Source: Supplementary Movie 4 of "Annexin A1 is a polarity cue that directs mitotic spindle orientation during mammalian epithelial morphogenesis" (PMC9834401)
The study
The authors work with human mammary epithelial cells (MCF-10A line) and primary mammary cells. They ask whether the membrane-associated protein Annexin A1 (ANXA1) has a role in cell division, and how it relates to LGN, a protein known to help position the mitotic spindle.

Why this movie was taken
It is one of several live recordings of LGN in dividing cells, with or without ANXA1 knockdown. A clonal MCF-10A line stably expressing GFP-LGN was transfected for 72 h with an siRNA against ANXA1 (si-ANXA1#1); a control-siRNA cell is in a separate movie. Green is GFP-LGN; magenta is DNA stained with Hoechst. Single panel; each frame is a maximum intensity projection of 40 planes 0.6 µm apart, taken on a deconvolution widefield microscope. The printed clock runs from 0.0 to 65.0 min over 27 frames, which suggests 2.5 min per frame, although the supplement says 3 min. Scale bar 5 µm. Neighbouring cells are also in view.

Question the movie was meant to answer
Where in the cell is GFP-LGN during division when ANXA1 is knocked down, and does that change over time?

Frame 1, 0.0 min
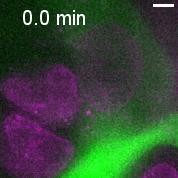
These are MCF-10A mammary epithelial cells depleted of ANXA1, a calcium-dependent phospholipid-binding protein, and GFP-LGN reports where part of the spindle-positioning machinery sits. From other work, LGN is largely cytosolic in interphase, held in a closed conformation. In mitosis it binds NuMA and membrane-anchored Gαi, building cortical patches, usually facing the spindle poles, where dynein pulls on astral microtubules to orient the spindle and keep it centred. The movie asks whether LGN still reaches the cortex and holds a stable, polarised position without ANXA1; the control cell needed for comparison is in a separate movie.

No cell in view is yet clearly in mitosis. The large central cell, probably the one to be followed, still has a broad, rounded nuclear region about 15–20 µm across, with faint, diffuse Hoechst and no resolvable condensed chromosomes. GFP-LGN fills its surrounding cytoplasm, is weaker over the nucleus, and forms no cortical crescent, so the cell is in interphase or just approaching mitotic entry. Neighbouring nuclei stain more strongly but are also uncondensed. The intense GFP-LGN band below appears to be the cytoplasm of an adjacent cell, skirting its nucleus; it probably reflects higher expression or greater cell thickness and should not be read as cortical recruitment in the central cell.

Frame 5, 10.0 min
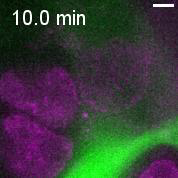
The central cell is probably passing from late prophase toward nuclear envelope breakdown, which supports the earlier suggestion that it was approaching mitosis. Its nucleus kept a smooth outline for the first 5 min. By 7.5 min a small Hoechst-rich clump stood out at the rim, and by 10 min several faint clumps lie around the edge, consistent with chromatin condensing against the nuclear envelope. One side of the nucleus has drawn in by about 3 µm since 5 min, and its outline became ragged in the last 2.5 min, so the nucleus may be losing its envelope or deforming as the cell starts to round.

GFP-LGN stays diffuse in the cytoplasm and is still clearly weaker over the chromatin region, so the envelope is probably still keeping cytoplasmic protein out. No cortical patch has formed. That is not yet evidence of an ANXA1-depletion defect, because in other cells LGN builds up at the cortex mainly after mitotic entry. The neighbouring nuclei remain uncondensed.

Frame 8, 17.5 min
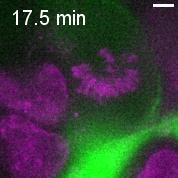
The cell has entered prometaphase and is gathering its chromosomes toward a plate. The nuclear envelope opened between 10 and 12.5 min: GFP-LGN, until then held back from the nucleus, evens out across the chromatin region by 12.5 min, while condensing threads still keep the rounded outline of the nucleus. By 15 min separate chromosomes formed a loose arc in the cytoplasm. By 17.5 min most are packed into a curved band about 16 µm long, probably through microtubule capture and congression, while a few lag on its concave side.

GFP-LGN now makes a thin, faint cortical arc along one flank, barely detectable at 15 min, as the cell outline rounds and sharpens. This suggests LGN can reach the cortex despite ANXA1 depletion. The arc lies beside one end of the forming plate rather than squarely facing it, but spindle poles are unlabelled and the axis may not be settled. Overlap from the bright neighbour, which adjoins the arc's lower end, could contribute.

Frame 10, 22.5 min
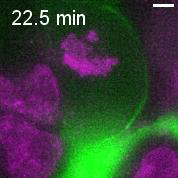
The cell is still in prometaphase, and GFP-LGN recruitment is spreading along its cortex. The faint flank arc sharpened by 20 min. By 22.5 min a thin rim runs from the contact with the bright neighbour around the flank to the opposite end of the cell. Much of it lies far from that neighbour, which weakens the overlap explanation and shows that some LGN reaches the cortex after ANXA1 depletion. The rim is strongest near its two ends and weaker between them, perhaps the start of polarised patches, though its breadth suggests they are not yet well restricted.

Chromosomes continue to congress: the band shortens from about 16 to 14 µm, but it remains bent and at least one chromosome still lags on its concave side. The whole mass has moved roughly 7 µm in 5 min relative to neighbouring nuclei, away from the bright cell, while its band tilts by about 20°. Cortical pulling on astral microtubules could move the spindle this way. The adjacent flank draws in by only about 2.5–3 µm, so rounding could contribute but need not explain all of it, and without the control this cannot be called a defect.

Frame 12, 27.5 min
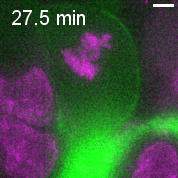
The cell is still in prometaphase, and its chromosomes are sorting into two groups. The main band shortens from about 14 to 9–10 µm and straightens, while its tilt steepens by roughly 10–20°, so the spindle is probably turning. Meanwhile the chromatin off its concave side becomes a larger, clearer cluster about 6 µm from the plate, joined to it by fainter chromatin. These are probably chromosomes near one spindle pole that have not congressed, although a bent or tilted plate seen in projection could look similar. "At least one" lagging chromosome now looks like an underestimate.

Cortical GFP-LGN is shifting along the flank rather than holding steady. The strong stretch near the bright neighbour falls to under half its 22.5 min strength by 27.5 min, while the arc toward the far end strengthens and a thin line persists between them. This weakens the idea of two emerging, stable patches. Because one stretch rises as another falls and the cytoplasmic signal has not dimmed, bleaching is unlikely; LGN is probably redistributing, though a change in the cell's contact or overlap with its neighbour could contribute to the loss.

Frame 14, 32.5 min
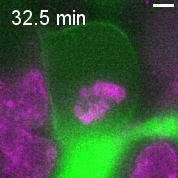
The mitotic apparatus is sweeping through the cell instead of settling at its centre. In 5 min the chromosomes travel about 11 µm toward the bright neighbour while surrounding nuclei stay put, moving faster in the second half. This reverses their earlier drift and suggests unbalanced or poorly anchored pulling on the spindle, although cell reshaping could contribute: the far cell edge draws in by roughly 3 µm.

Cortical GFP-LGN shifts as well. The flank arc fades by 32.5 min, where the nearest chromosomes now lie within about 3–5 µm. Meanwhile a thin arc sharpens over the far end, about 14 µm from the nearest chromosomes, and a thin line appears on the opposite flank beside the neighbouring nuclei. The chromosomes are thus moving away from the clearest LGN. In flattened HeLa cells, LGN is lost from cortex near chromatin through the Ran pathway and builds up again far from it (PMC7521479), which could explain both the flank loss and the new far arc.

The chromatin turns and rearranges into two unequal bands joined at one end. A tilted prometaphase ring is more likely than anaphase, since the masses remain linked and show no clean, symmetric separation.

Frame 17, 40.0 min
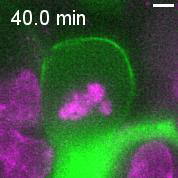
The cell remains in prometaphase, nearly 30 min after envelope breakdown, and is loading more GFP-LGN onto its cortex without resolving it into two opposed patches. The far-end arc brightens at each time point and extends down both flanks, forming a broad cap interrupted near one corner. Meanwhile the far edge draws in by about 4 µm; rounding could concentrate or sharpen the cortical signal, but continued recruitment is likely. The cap weakens beside the chromosomes, compatible with chromosome-linked clearing, although LGN has returned to part of that flank. The bright neighbour hides any patch on the opposite side.

The rapid sweep has stopped, leaving the chromosomes off-centre, but they keep rearranging. The two bands become a hook, then an oblique mass about 13 µm long with a smaller side cluster, which supports the tilted-prometaphase reading over anaphase. Unstable spindle orientation and incomplete congression are both plausible; without labelled poles they cannot be separated.

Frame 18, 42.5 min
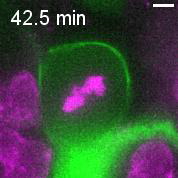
The cell is completing chromosome congression and bringing its mitotic apparatus back toward the centre. The separate side cluster has joined one end of the main mass, where it probably makes the remaining hook. The oblique band is still about 13 µm long but is narrower and denser, so this is late prometaphase approaching metaphase. The chromosomes move about 2–2.5 µm toward the LGN cap while the far cortex draws in by about 1 µm. Pulling from the cap could drive this recentring, though reshaping may contribute.

The GFP-LGN cap persists but is misplaced for this plate. If the spindle lies perpendicular to the band, one pole should face the corner where the cap is interrupted, whereas strong LGN lies beyond one plate end. LGN also remains on the flank, about 5.5–6 µm from that end. In flattened HeLa cells, chromatin inhibits cortical LGN only within roughly 4–4.5 µm (PMC7521479), so LGN here may simply lie beyond the reach of chromosome-linked clearing. Misaligned or delayed LGN polarisation is plausible, but the poles are unlabelled and the opposite cortex is still hidden.

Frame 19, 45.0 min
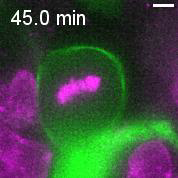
The cell is nearing metaphase, and its spindle is probably turning toward the GFP-LGN cap. The hook folds into the main mass, leaving a more continuous, slightly bent plate that shortens from about 13 to 12 µm. The plate rotates by roughly 10–15° and moves nearly 2 µm, toward the far cortex and the flank beside the neighbouring nuclei, while the far cortex and the flank on the other side each draw in by about 1 µm. Continued rounding therefore explains part of the narrowing gap, but not the plate's own movement.

The perpendicular to the plate now meets the weaker edge of the cap rather than the interrupted corner, so the earlier mismatch is shrinking. LGN–dynein pulling could produce this turn, although the unlabelled poles leave it unproven. The strongest LGN still lies to one side of the inferred axis, and beyond the corner gap the flank beside the neighbouring nuclei carries a short stretch nearly as bright as the cap. After ANXA1 depletion, LGN in this cell thus runs along the far cortex and both flanks instead of concentrating at the inferred poles; a patch at the bright neighbour's border remains undetectable.

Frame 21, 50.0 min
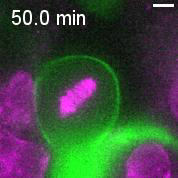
The cell now has a compact, straight metaphase-like plate near its centre, but its spindle is probably still turning. The bend in the chromosomes persists at 47.5 min, then resolves by 50 min into a band about 12 µm long with no separate chromosomes visible. Most of a roughly 20° rotation also occurs in those last 2.5 min. The far cortex draws in by about 2.5 µm, so continued rounding helps centre the plate.

GFP-LGN now spreads around nearly the whole visible outline. The cap loses its bright stretch over the far cortex and becomes a thinner, more even rim reaching down one flank, while the stretch on the opposite flank moves from its upper to its lower part. LGN is probably redistributing along the cortex, with some loss from the far end, rather than focusing into two polar patches.

The shrinking mismatch I inferred at 45 min has not held: one inferred pole again faces the weakly labelled corner, and the strongest rim lies only about 4.5 µm beyond a plate end. The other pole faces the border obscured by the bright neighbour. This fits unstable LGN–spindle alignment after ANXA1 depletion, but the control is needed to attribute it.

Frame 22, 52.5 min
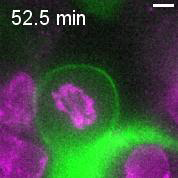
The cell has most likely just begun anaphase. In 2.5 min the edge-on plate has become an elongated chromatin loop about 12 µm by 8 µm with a chromatin-poor centre, its long axis perpendicular to the former plate. Sister sets moving apart along the spindle would stretch the chromatin in just this direction. The loop's two ends are then probably the leading centromere regions, and its sides trailing chromosome arms, though unresolved links between the sets could also be bridges. A metaphase plate tipped to show a ring is less likely: tipping alone should keep the ring's long side along the plate, so the spindle would also have had to turn by about 90° in one interval.

GFP-LGN thins further. The far cortex loses about half or more of the strength it had at 45 min, the clearest stretch stays on the upper part of one flank, and a weaker stretch persists on the opposite lower flank. The far cortex draws in by about 2 µm and the chromosomes shift similarly, so reshaping continues. The cell therefore appears to be separating its sisters while LGN is a weak, nearly circumferential rim with no visible polar pair; the bright neighbour still hides one pole.

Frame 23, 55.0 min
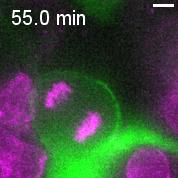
The cell is now clearly in anaphase, nearly 45 min after envelope breakdown. Its sister chromatids form two parallel bands, about 8 µm long and 11 µm apart, with no chromatin bridge resolved between them. The checkpoint was therefore satisfied despite the long rearrangement. The bands lie at the two ends of the chromatin loop of 2.5 min earlier and roughly parallel to the former plate, so the loop's sides were probably arms that have since been drawn in. Faint chromatin inside the band away from the bright neighbour may be the last trailing arms or a tilted set.

GFP-LGN nearly fades over the far cortex, which flattens by about 2 µm. The clearest arc remains on one flank, from near the spindle equator toward the neighbour-side set, while the corner facing the other set stays weak. The opposite lower flank keeps only a faint stretch. After ANXA1 depletion, this cell thus separates its sisters without visible paired polar LGN patches, though the neighbour hides one pole. Its clearest LGN sits near where the cell will have to furrow rather than at the visible pole.

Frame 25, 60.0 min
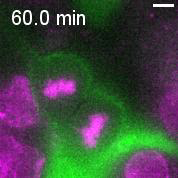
The cell has moved from anaphase into cytokinesis, and its spindle elongates as a furrow forms. The sister sets separate from about 11 to 12.5 µm by 57.5 min, then barely further, to about 13 µm, while the far cortex bulges outward by roughly 4 µm. The flank indents between them by 57.5 min. The opposite side draws in mainly afterward, suggesting asymmetric furrowing, presumably by RhoA-driven actomyosin. The line joining the sets barely turns, but between 57.5 and 60 min the sets themselves tilt apart to about 50°, with their flank-side ends closer together, probably as the daughters reshape. The far set compacts, supporting trailing arms at 55 min; a faint point on the other set faces the midzone and may be a late arm.

GFP-LGN's sharp flank arc becomes patchy, then broad and blurred, while a weak, diffuse rim returns over the far pole and a faint stretch remains on the opposite flank. LGN is probably redistributing or leaving the cortex, though the changing cell shape could blur the rim. It still forms no strong polar crescent here, and the neighbour continues to obscure the other pole.

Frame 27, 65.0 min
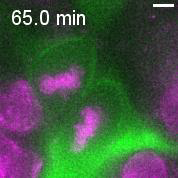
The cell is passing from late anaphase into telophase, with cytokinesis still under way when the movie ends. The sister sets stay about 13 µm apart, so spindle elongation has largely stopped. By 65 min both broaden, dim and lengthen from about 8 to 10–11 µm, consistent with early decondensation, though tilt or flattening could contribute. A small chromatin point persists on the midzone side of each set, probably trailing arms; no bridge is resolved.

Mostly by 62.5 min, the far daughter's pole bulges outward by about 3 µm and the other daughter's shoulder rounds up, deepening the cleft. A faint GFP-LGN line follows the cleft inward by 65 min; closure on the opposite side is unclear.

GFP-LGN briefly sharpens around both daughters' visible outlines, including the far pole, then weakens. Thus LGN reaches the cortex after ANXA1 depletion, but no stable paired polar patches were visible through division. The hidden neighbour-side pole and separate control limit attribution to ANXA1.

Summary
LGN normally links membrane-bound Gαi to NuMA and dynein, which pull on astral microtubules to position the spindle. In this ANXA1-depleted cell, GFP-LGN is diffuse and cytoplasmic until mitosis. The nuclear envelope opens between 10 and 12.5 min, when GFP-LGN floods the chromatin region, and a faint cortical LGN arc appears as chromosomes congress. The arc spreads by 22.5 min, shifts toward the far end by 27.5 min, and is lost from the flank by 32.5 min. It is replaced by a far-end cap that strengthens to about 42.5 min and runs down both flanks, then evens out into a thinner, nearly circumferential rim by 50–52.5 min. Meanwhile the chromosomes drift, sweep about 11 µm toward the bright neighbour, and return as the far cortex draws in, forming a compact plate only at 50 min. Anaphase begins by 52.5 min, when the chromatin is stretched into a loop along the spindle axis, and separated sister sets follow at 55 min. The cell furrows by 57.5–60 min and reaches early telophase by 65 min, when LGN lies weakly around both daughters. Cytokinesis is unfinished.

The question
The movie answers this largely. After ANXA1 knockdown, GFP-LGN still reaches the cortex, but its position changes throughout division: a flank arc (17.5–22.5 min), a cap along the far cortex and both flanks with a gap at one corner (40–45 min), a thinning rim around most of the visible outline (50–52.5 min), a clearest arc on one flank in anaphase (55 min), then weak, broad signal around the daughters (60–65 min). No stable pair of patches facing the inferred poles is visible, and at 42.5 and 50 min strong LGN lies beyond a plate end while a pole-facing corner is weak.

The control recording looks different. There, with the envelope opening in the same interval, two crescents face the plate from about 15 min, persist to 30 min and leave the cortex at the plate ends almost free of LGN; the sisters have separated by 32.5 min, about 20 min after breakdown, against about 40 min here. This supports a role for ANXA1 in patterning LGN rather than bringing it to the cortex, but it compares one cell with one cell, the bright neighbour hides one cortex here, and the poles are unlabelled.

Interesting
First, the chromosomes make long excursions, about 7 µm one way by 22.5 min and 11 µm back by 32.5 min. Unbalanced cortical pulling could drive them, or the rounding cell could carry them. In flattened HeLa cells, monopolar spindles wander in a similar way because chromatin strips LGN from nearby cortex while LGN builds up far away and draws the spindle back (PMC7521479). The far cap that forms here after the sweep, followed by the chromosomes' return, would fit such a loop. I am confident of the movement, not the cause. Label poles and membrane, and compare control, dynein-inhibited and ANXA1-rescued cells.

Second, the far cortex repeatedly draws in while the neighbour-side border is obscured, so the cell may round asymmetrically because of that contact. LGN's cap and its corner gap might then reflect adhesion or local membrane folding. This is speculative. Image E-cadherin and a membrane marker with LGN, and compare isolated with contacting cells.

Third, the flank furrows first (57.5 min), and the sister sets then tilt apart by about 50–65° between 60 and 65 min, while the control's sets stay nearly parallel. Uneven furrowing or neighbour contact could rotate them. The tilt is clear in projection; its cause is uncertain. Volumetric imaging with myosin and microtubule markers, across many control and knockdown cells, would test it.

